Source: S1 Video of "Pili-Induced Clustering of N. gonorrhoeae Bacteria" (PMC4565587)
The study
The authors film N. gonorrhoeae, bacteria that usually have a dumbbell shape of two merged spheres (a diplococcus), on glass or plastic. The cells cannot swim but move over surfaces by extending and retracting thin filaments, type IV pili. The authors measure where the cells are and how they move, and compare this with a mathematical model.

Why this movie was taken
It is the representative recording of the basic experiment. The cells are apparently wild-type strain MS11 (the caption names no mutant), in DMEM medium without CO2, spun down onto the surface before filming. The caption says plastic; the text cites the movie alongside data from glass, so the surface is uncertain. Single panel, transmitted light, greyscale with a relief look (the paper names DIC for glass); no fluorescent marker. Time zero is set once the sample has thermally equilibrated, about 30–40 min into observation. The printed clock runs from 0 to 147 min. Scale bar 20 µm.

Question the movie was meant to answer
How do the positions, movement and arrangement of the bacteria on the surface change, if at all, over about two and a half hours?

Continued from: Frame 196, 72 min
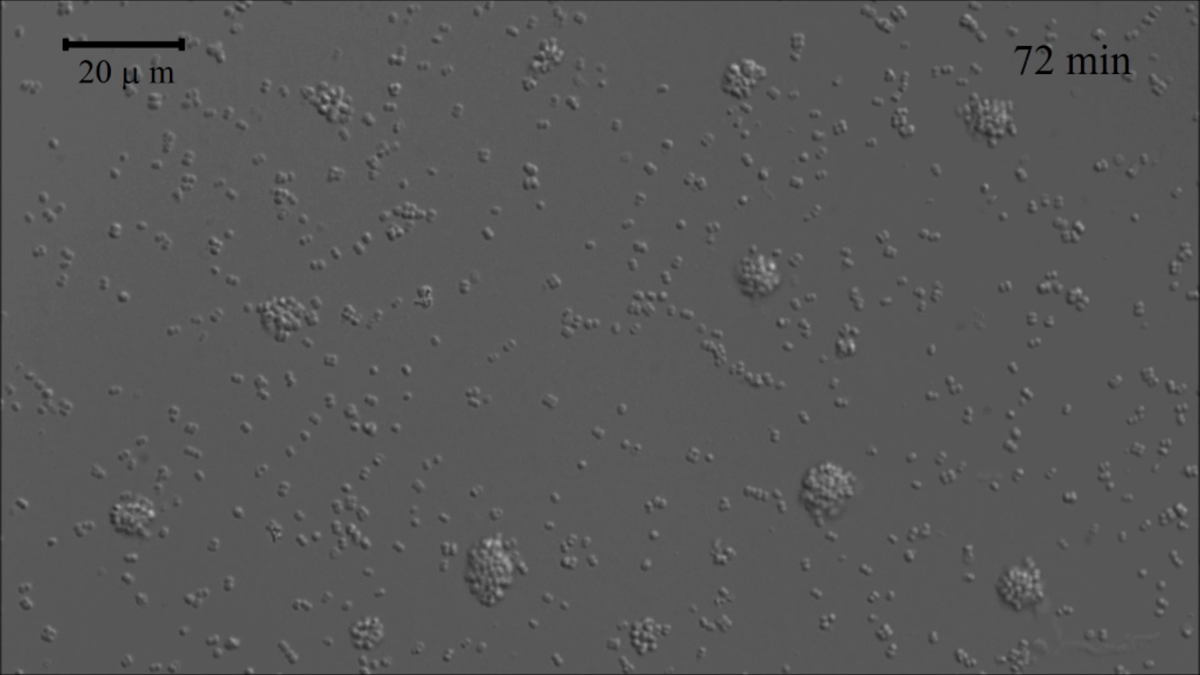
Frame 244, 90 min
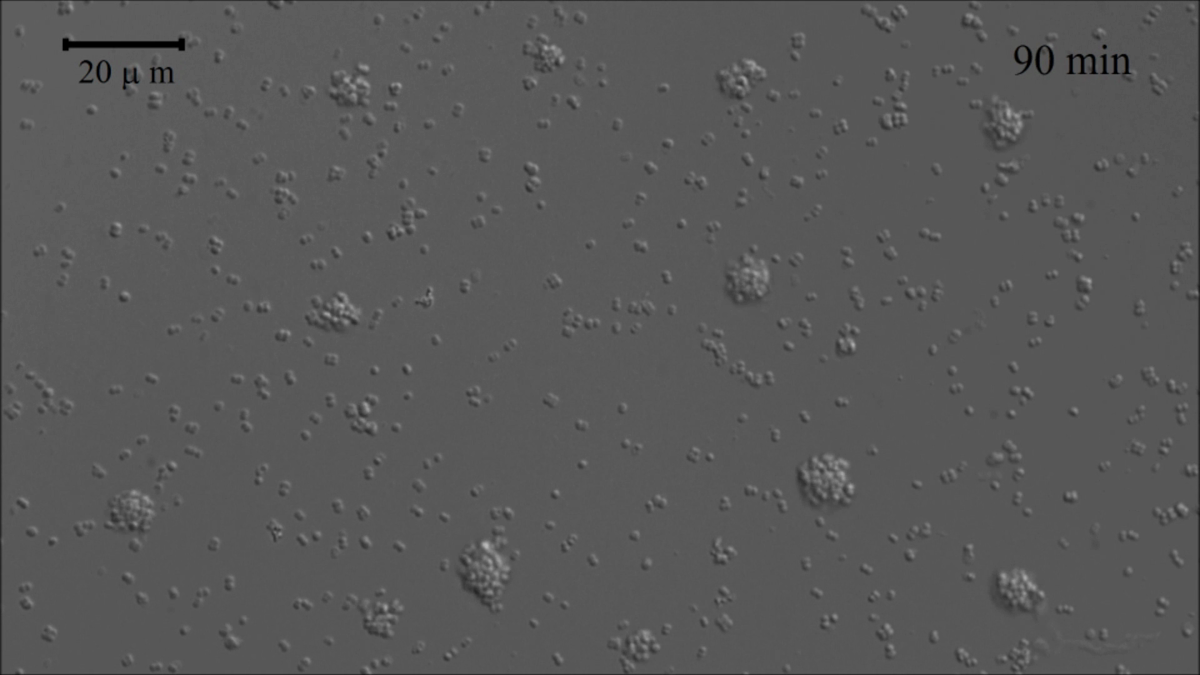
The gonococcal microcolonies have reached a regime of holding together while changing shape, with no mergers among the large ones in 18 min. The left-central colony, which had only spread in place and returned, now becomes a traveller: it creeps rightward, covers about 5 µm between 81 and 84 min and lies about 9 µm from its 72 min position by 87 min, then backs up by less than 1 µm. It stays intact, stretches along its path and overlaps the spot where a few diplococci lay, probably taking them in.

The upper-right colony, loose at 72 min, is compact again, suggesting that pulling between cells has regained the advantage over surface pulling. The colony below and right of centre only jostles, as expected when opposing pili nearly cancel.

The dispersed cells are settling too. In each 3 min step now, about 85% stay within 0.5 µm of their old positions, against little over 40% at the start, and this share has risen steadily, so motility is fading gradually rather than switching off.

Small groups still turn over. The gathering between the lower-left and lower-central colonies has dispersed, while another formed above it by 84 min and persists. On the right, several diplococci packed together by 87 min and had loosened by 90. The curved string and small raised clump remain anchored.

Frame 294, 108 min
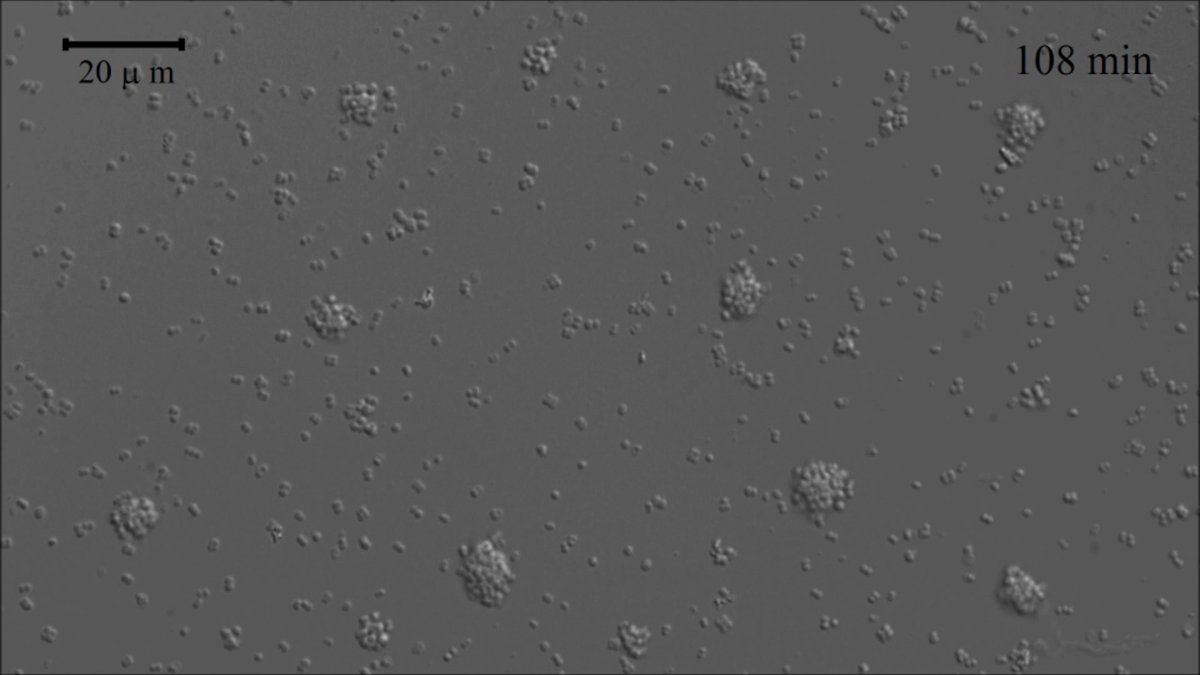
The upper-right gonococcal microcolony is now joining a whole small group. A handful of cells just below it packed together by 93 min, and group and colony closed the gap by about 96–99 min, each shifting roughly 2 µm, probably as pili linking the two retracted. At 108 min the group forms a short tail on a colony that has become broader.

The tail has not been absorbed, and from 99 min its core keeps its place to within about 0.5 µm while the colony body moves beside it by 1 to 2 µm at a time. It is therefore held by the surface, and the colony is moored to it rather than reeling it in. Its core also becomes steadily stronger in relief while free diplococci do not change, so this is not a focus effect. Tilted, lifted or dying cells, or dense debris stuck among them, would all fit.

Small groups can also travel and last. On the right, several cells drew together and apparently moved about 10 µm by 96 min, joining diplococci there in a cluster that persists through 108 min. The group above the lower-left and lower-central colonies survives too, so the earlier view that few pilus links cannot hold was too strong.

The large colonies mostly shift 3 µm or less, with no mergers; the right-of-centre one elongates, while the upper-left one and a bottom-edge group round up. The curved string and small raised clump remain anchored.

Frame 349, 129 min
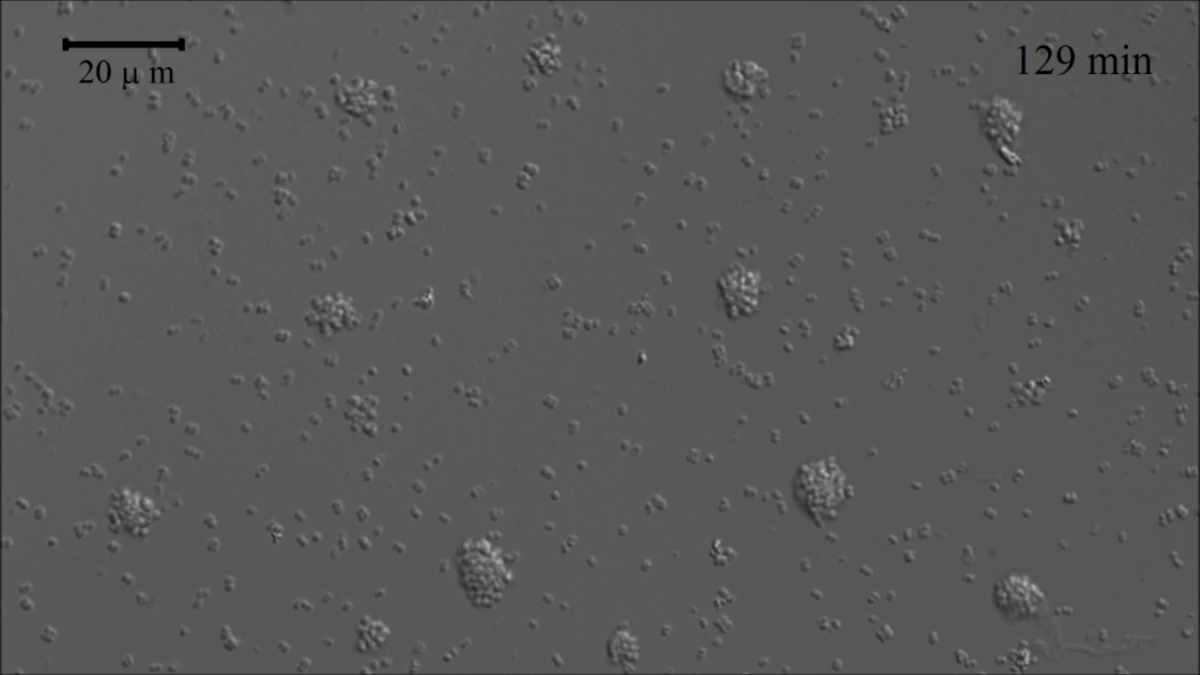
The gonococcal population is now nearly settled: over 21 min about 84% of dispersed cells keep their positions to within 0.5 µm, unlike in the first 9 min, when only about a third did. The slowing continues a gradual trend rather than beginning here. Firm adhesion or weaker pilus activity could explain it. In other work oxygen depletion slows retraction, but oxygen was not measured here and some groups still rearrange. Many isolated pairs and foursomes look unchanged too, so there is little sign of rapid division.

The upper-right microcolony remains moored to its tail. It shifts about 2 µm toward the captured group by 114 min, so less of the tail protrudes, then creeps back and sideways, narrowing as more of it shows again. The tail's core hardly moves throughout and gains still more relief, so surface grip probably keeps the merger incomplete.

Pulling between cells still tightens some groups: the elongated one at right condenses by about 111 min and persists, and the lower-right colony rounds up, while a group left of centre near the top loosens into a row. The small raised clump near centre right, unchanged for so long, tilts or flattens at 117–120 min and by 123 min has shifted about 1 µm against its neighbouring diplococci, so part of its grip has changed. The large colonies move about 3 µm or less, without merging.

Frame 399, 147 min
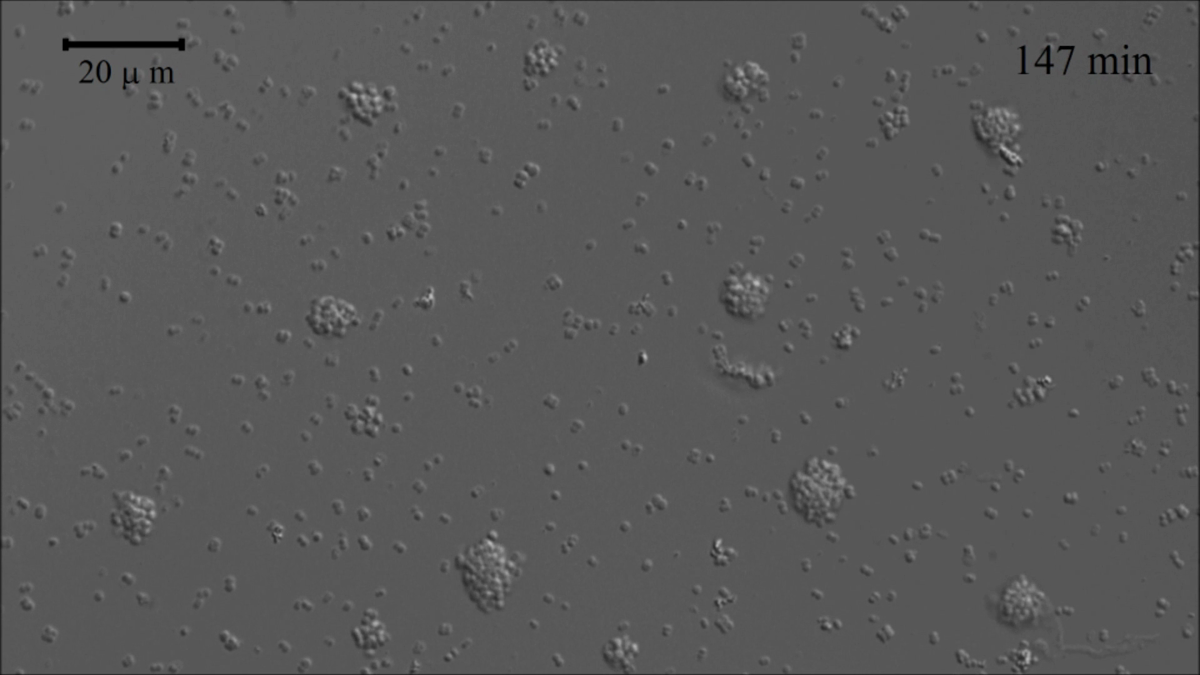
The gonococcal population stays nearly settled: nearly nine in ten dispersed cells keep their places over 18 min, and the large microcolonies shift only about 1–2 µm without merging. Pulling within colonies evidently continues. The right-of-centre colony is rounder and denser by 135 min and stays so, and the left-central and upper-left ones also tighten. The upper-right colony broadens and rounds again, but its tail remains distinct and fixed in place after about 50 min of contact, so the group is still poorly mixed into the body.

The clearest change is in the anchored curved string below the right-of-centre colony. It looks normal at 132 min, but at 135 min its cells form a thicker, more continuous ridge with a faint streaked halo on one side, and it stays that way without travelling. A change completed within one 3 min step points to a sudden event rather than growth or slow accumulation. Extracellular material settling onto the string, like the strand that attached to the lower-right colony, would fit; so would cells lifting off the surface together. Transmitted light cannot distinguish them.

Over the whole recording, a mostly scattered population has partly sorted into compact colonies, while many cells remain single. Early mergers and captures point to pilus-driven gathering, with division a possible later contributor.

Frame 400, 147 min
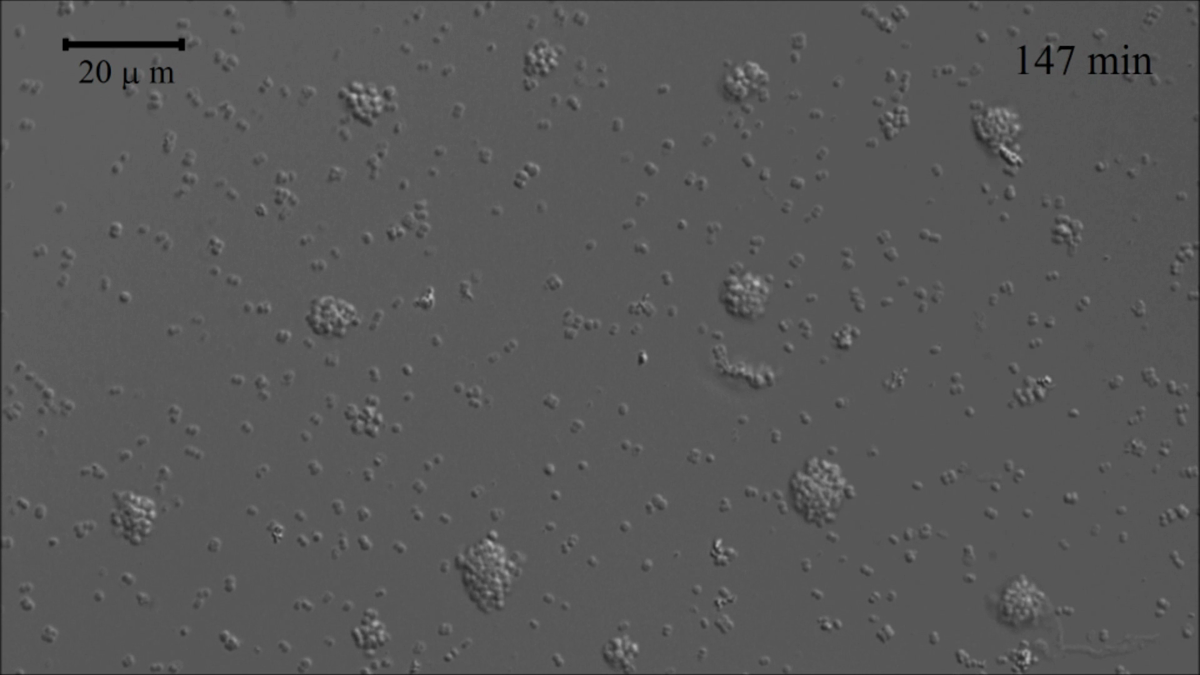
The gonococci have not changed, because the clock still reads 147 min and every colony and diplococcus sits exactly where it was. This is the final exposure repeated, so it adds no evidence that the population has stopped moving.

The still does show that compact microcolonies end up alongside many unrecruited diplococci. Single pairs lie only about 2–3 µm from the left-central colony, within the reach of type IV pili known from other work (one to several micrometres), yet remain separate at this moment. Being close therefore does not guarantee capture: those cells may grip the surface too firmly, carry few active pili, or be pulled equally from other sides. The loose group below that colony still has gaps between its cells, so aggregation is incomplete. One still cannot tell whether such groups are assembling, dispersing or dividing.

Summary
Gonococci move and gather with one machine: type IV pili extend, bind the surface or neighbouring pili, and retract (known from other work; pili are not resolved here). At 0 min most diplococci were dispersed, with only a few clumps. By 9–24 min cells had gathered into compact microcolonies within minutes, faster than division could explain. Two clusters merged by 12 min, came apart at 15, rejoined by 18 and rounded up by 24 min. Pilus pulling between cells is the likely cause. From 24 to about 90 min microcolonies tightened, crawled in bursts of roughly 4–11 µm, stretched and rounded again, while small groups assembled and broke apart. Neighbouring colonies moved in different directions while some cells stayed fixed, so drift cannot explain this. Meanwhile the dispersed cells settled steadily: the share keeping its place over 3 min rose from about 42% to 86% by 90 min and 93% at the end. The upper-right colony met a small surface-held group at about 96–99 min and stayed moored to it, unmixed, at 147 min. About a dozen compact colonies ended beside many unrecruited diplococci.

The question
The arrangement changes: a mostly scattered population partly sorts into rounded microcolonies, and separate small objects fall by about a third, mostly in the first hour. Compare 0 and 24 min for early gathering, 24 and 57 min for consolidation, and 108 and 147 min for the nearly settled state. Movement is uneven, reversible and greatest early; large colonies did not merge after the first merger. The movie answers clearly for position and arrangement, and partly for movement, because frames at least 3 min apart miss individual crawling paths. It does not show mechanism: pili are invisible, there is no pilus or retraction mutant, and division may add cells late. One field cannot show how typical this is.

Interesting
1. The population slows gradually from the start, with no sharp switch. The number of cells that stay put rises from about 180 to 260, so the slowing is not only the removal of mobile cells into colonies. Oxygen depletion alone fits poorly, since in other work it slows twitching as a switch, from about 1.5 to 0.5 µm/s [PMC3691265]; starvation, lost piliation or strengthening adhesion could cause it. I am sure of the slowing, not of its cause. Test by exchanging the medium, measuring oxygen, and tracking single cells at seconds-scale intervals.

2. Extracellular material appears in sudden events. A folded sheet about 40 µm across passes over two colonies at 27 min only, a strand about 20 µm long attaches to the lower-right colony between 42 and 45 min and stays, and the curved string thickens and gains a halo between 132 and 135 min. Strain MS11 secretes single-stranded DNA that helps early biofilm formation [PMC4207684], but vesicles, lysis products or debris from the medium would also fit. The events are certain, the composition and any link between them are not. Test with a DNA dye, DNase, a secretion mutant and cell-free medium.

3. A few fixed objects gain relief steadily while the ordinary cells do not, so focus is not the cause. They include the core of the upper-right tail, an irregular body right of the left-central colony that arrived by 21 min, and a small body that landed between 99 and 105 min on bare surface near the centre. They could be dying or tilted cells, or debris and mineral deposit growing as the medium loses CO2. The gain is certain, its meaning is not. Test with a viability stain, z-stacks, pH measurement and cell-free medium.

